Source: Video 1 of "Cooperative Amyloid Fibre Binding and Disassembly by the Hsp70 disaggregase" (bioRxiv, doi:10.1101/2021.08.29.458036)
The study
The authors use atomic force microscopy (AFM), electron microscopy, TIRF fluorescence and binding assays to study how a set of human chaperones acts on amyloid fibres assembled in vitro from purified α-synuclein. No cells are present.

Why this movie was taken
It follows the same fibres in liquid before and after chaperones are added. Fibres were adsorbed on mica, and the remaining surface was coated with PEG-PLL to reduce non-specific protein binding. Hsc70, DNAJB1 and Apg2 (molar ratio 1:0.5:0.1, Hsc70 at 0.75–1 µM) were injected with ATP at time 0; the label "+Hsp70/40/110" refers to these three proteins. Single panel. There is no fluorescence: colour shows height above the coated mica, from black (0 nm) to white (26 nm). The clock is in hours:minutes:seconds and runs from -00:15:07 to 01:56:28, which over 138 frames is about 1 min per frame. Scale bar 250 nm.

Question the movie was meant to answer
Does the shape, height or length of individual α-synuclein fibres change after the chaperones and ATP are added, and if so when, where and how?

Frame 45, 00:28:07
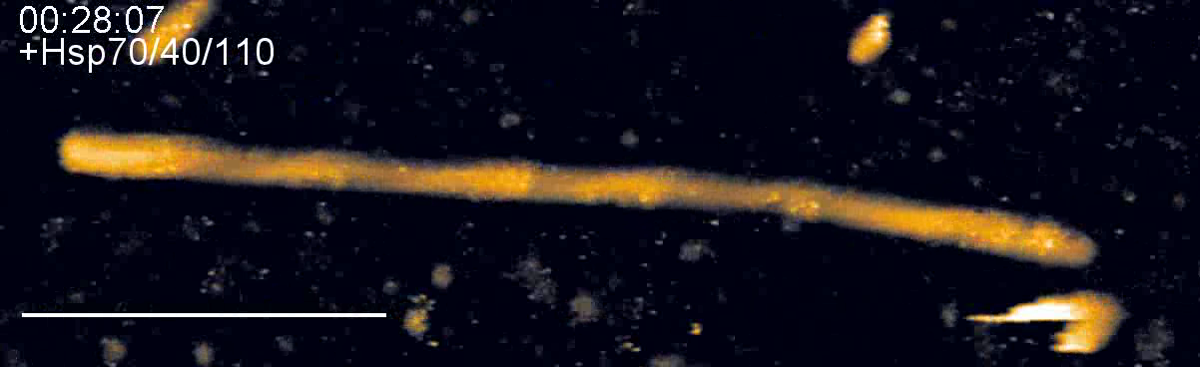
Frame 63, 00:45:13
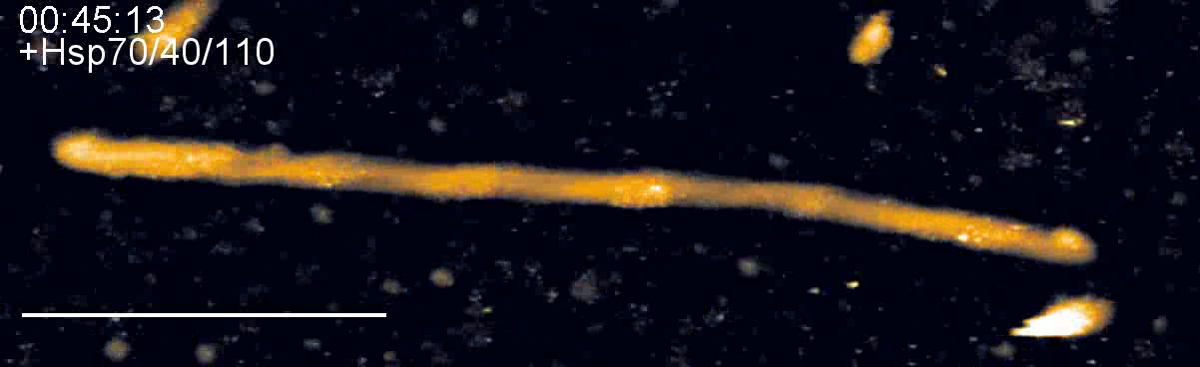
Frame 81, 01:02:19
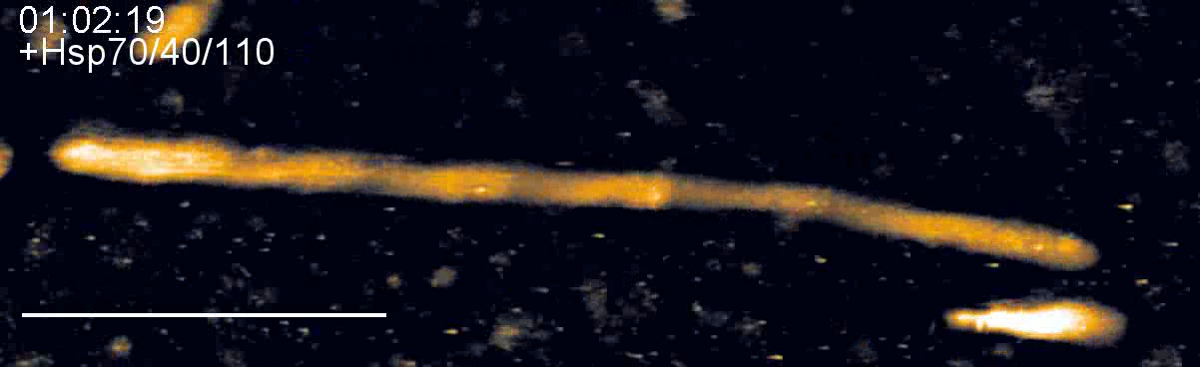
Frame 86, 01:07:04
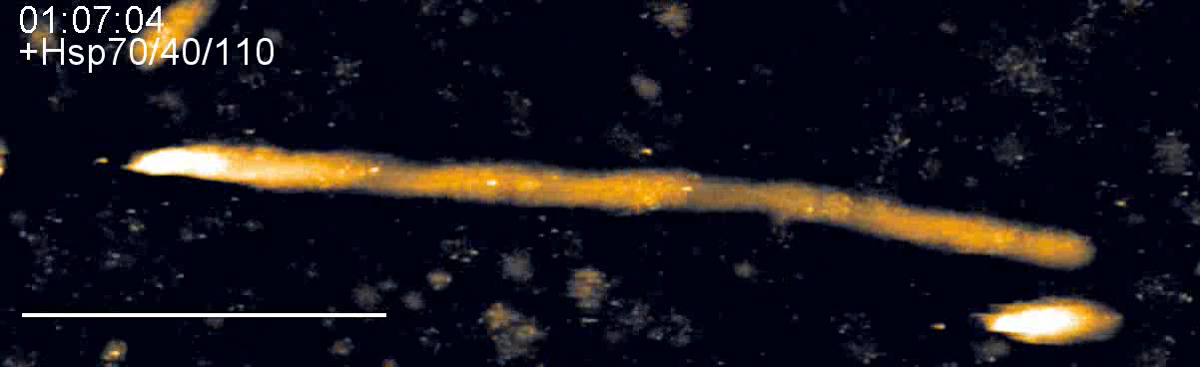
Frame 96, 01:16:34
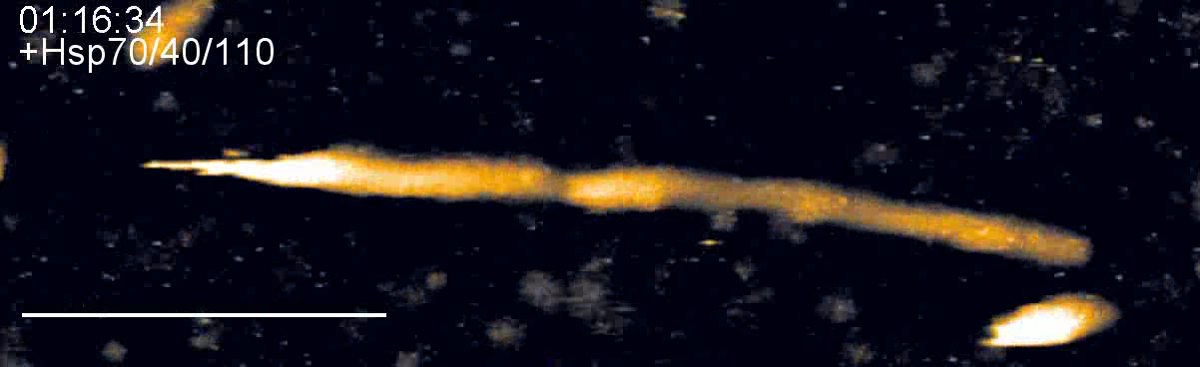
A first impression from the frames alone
The break forms at a coat boundary that was visible about 40 minutes earlier. Seen: at about 00:27-00:30 the coated fibre is already divided into two swellings with a low step between them. The notch that deepens from 01:09:55 and becomes a near-empty gap by 01:25:07 lies at about the same place. The two taller spots of the bare fibre sit on either side of it. Inference: the cut site may be set by the fibre's own structure (a twist crossover, packing fault or junction between stretches) which coats poorly and is mechanically weak, rather than being a random place of chaperone attack.

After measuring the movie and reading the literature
Fibre breaks near an early dip in its coat
The spot where this chaperone-coated fibre splits was already a shallow dip about 40 minutes earlier, and three of four breaks in the two movies lie near a dip seen beforehand, but there are too few breaks to rule out chance and no sign in this fibre of a built-in weak point.

When Hsc70, DNAJB1, Apg2 and ATP are added, this alpha-synuclein fibre is coated, shortens in bursts from its left end, and is cut near the middle. Was the cut site marked beforehand?

What could not be settled comes first. There is one break here and three in the only other AFM movie. Tested by distance to the nearest dip, breaks lie closer than random sites with p = 0.045 in early windows but 0.13 in late ones; tested by height they do not (p = 0.34 and 0.20). The no-ATP control exists only as stills.

What is seen: a shallow dip lay within about 12 nm of the future gap in all five averaged windows from about 10 to 68 min, on a background steady to a pixel. It was one of six dips spaced 84-121 nm; two others were deeper in frames 37-50 and the deepest never broke. A random site would lie as close to a dip one time in five.

The bare fibre does not clearly support a built-in weak point. An apparent bare dip 16 nm from the gap vanishes when the neighbouring bump, probably a stuck particle, is masked. The coat relief also shifted about 21 nm along a stationary fibre before settling, unequally in the two halves, so neither a fixed fault nor simple rolling explains it fully. The coat's repeat exceeds noise (p = 0.025) but the bare repeat does not (p = 0.44), so helical twist as its origin is an inference, helped by the paper's tomograms.

At the break, the stretch to the right rose 6 nm between frames 88 and 89 while the floor held; the floor dropped from frame 90. The early notch is thus a rising wall. A break narrower than the tip can resolve may already have been present.

In Video 2, one break sits on a dip present before injection, one gains a dip at the site about 20 min before, and one has none. Overall 3 of 4 breaks lie near a dip in the last pre-break window, 2 of 4 near a long-standing one.

The paper arrows this break and its kymograph contains the dark band, but says no visible change precedes breaks and tests helical repeat only against bursts. The published version counts five cuts in total.

Conclusion: the dip is real; its link to the cut is unproven. Chance coincidence with a repeating dip is most likely (about 0.45), a preference for coat borders next (0.3), an intrinsic weak site less so (0.2).

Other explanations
1. Cuts prefer borders of the coat, not fixed by the fibre. For: 3 of 4 breaks within 10 nm of a late dip; early-window distance p = 0.045; this gap lies at the edge of the stretch that rose one frame before the floor fell. Against: late-window p = 0.13, height p = 0.20-0.34; 925 px has no dip; a break hidden below tip resolution at frame 89 would reverse the order. About 0.3.
2. Intrinsic weak site that coats poorly (first reader). For: 858 px in Video 2 is low before injection (10.3-10.6 nm, 3rd percentile; 1 of 4); an unmasked bare dip lies 16 nm from the Video 1 gap. Against: masked bare profile; relief slides after injection; deeper Video 1 dips survive; 607 and 925 have no long-standing dip at the site. About 0.2.
3. AFM artefact. Drift excluded up to frame 100 (background within 1 px). Feedback undershoot beside a tall stretch could exaggerate the depth, but the gap outlasts most of the left segment. About 0.05.

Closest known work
Nearest, opened at passages: PMC9379549, published version of this study: same break and height rise; helical repeat tested for bursts only. Left as new: break position compared with earlier coat relief, and the right stretch rising one frame before the floor drops, in one fibre.
PMC11955550 (opened at passages): chaperone arrays follow the fibril's helical twist; no break positions.
PMC12623964 (opened at passages): polymorph shifts the balance of fragmentation and depolymerisation; bulk, not position on a fibre.
PMC8657883 (opened at passages): truncation and lateral association hinder clearance; no break positions.
Abstracts only: PMC9138312, PMC7492994 (fragmentation stability by fibril type), PMC8516981 (monomer removal from ends).

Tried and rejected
First drift correction: tip detector caught the neighbouring fragment and gave a false 28 px shift; redone. Height percentile alone (p = 0.34) was too narrow a test of 'near a dip'; the distance test was added and is more favourable to the first reader. Three-site p = 0.001 rejected as post-selected. Simple rolling of the fibre as the cause of the slide is weakened by the unequal shift of the two halves; a change of tip around frames 18-25 is possible. Helical origin of the relief downgraded after bare periodicity failed (p = 0.44). Positive control for both measures: the obvious 858 px dip is found (1st-3rd percentile, within 1-6 nm).

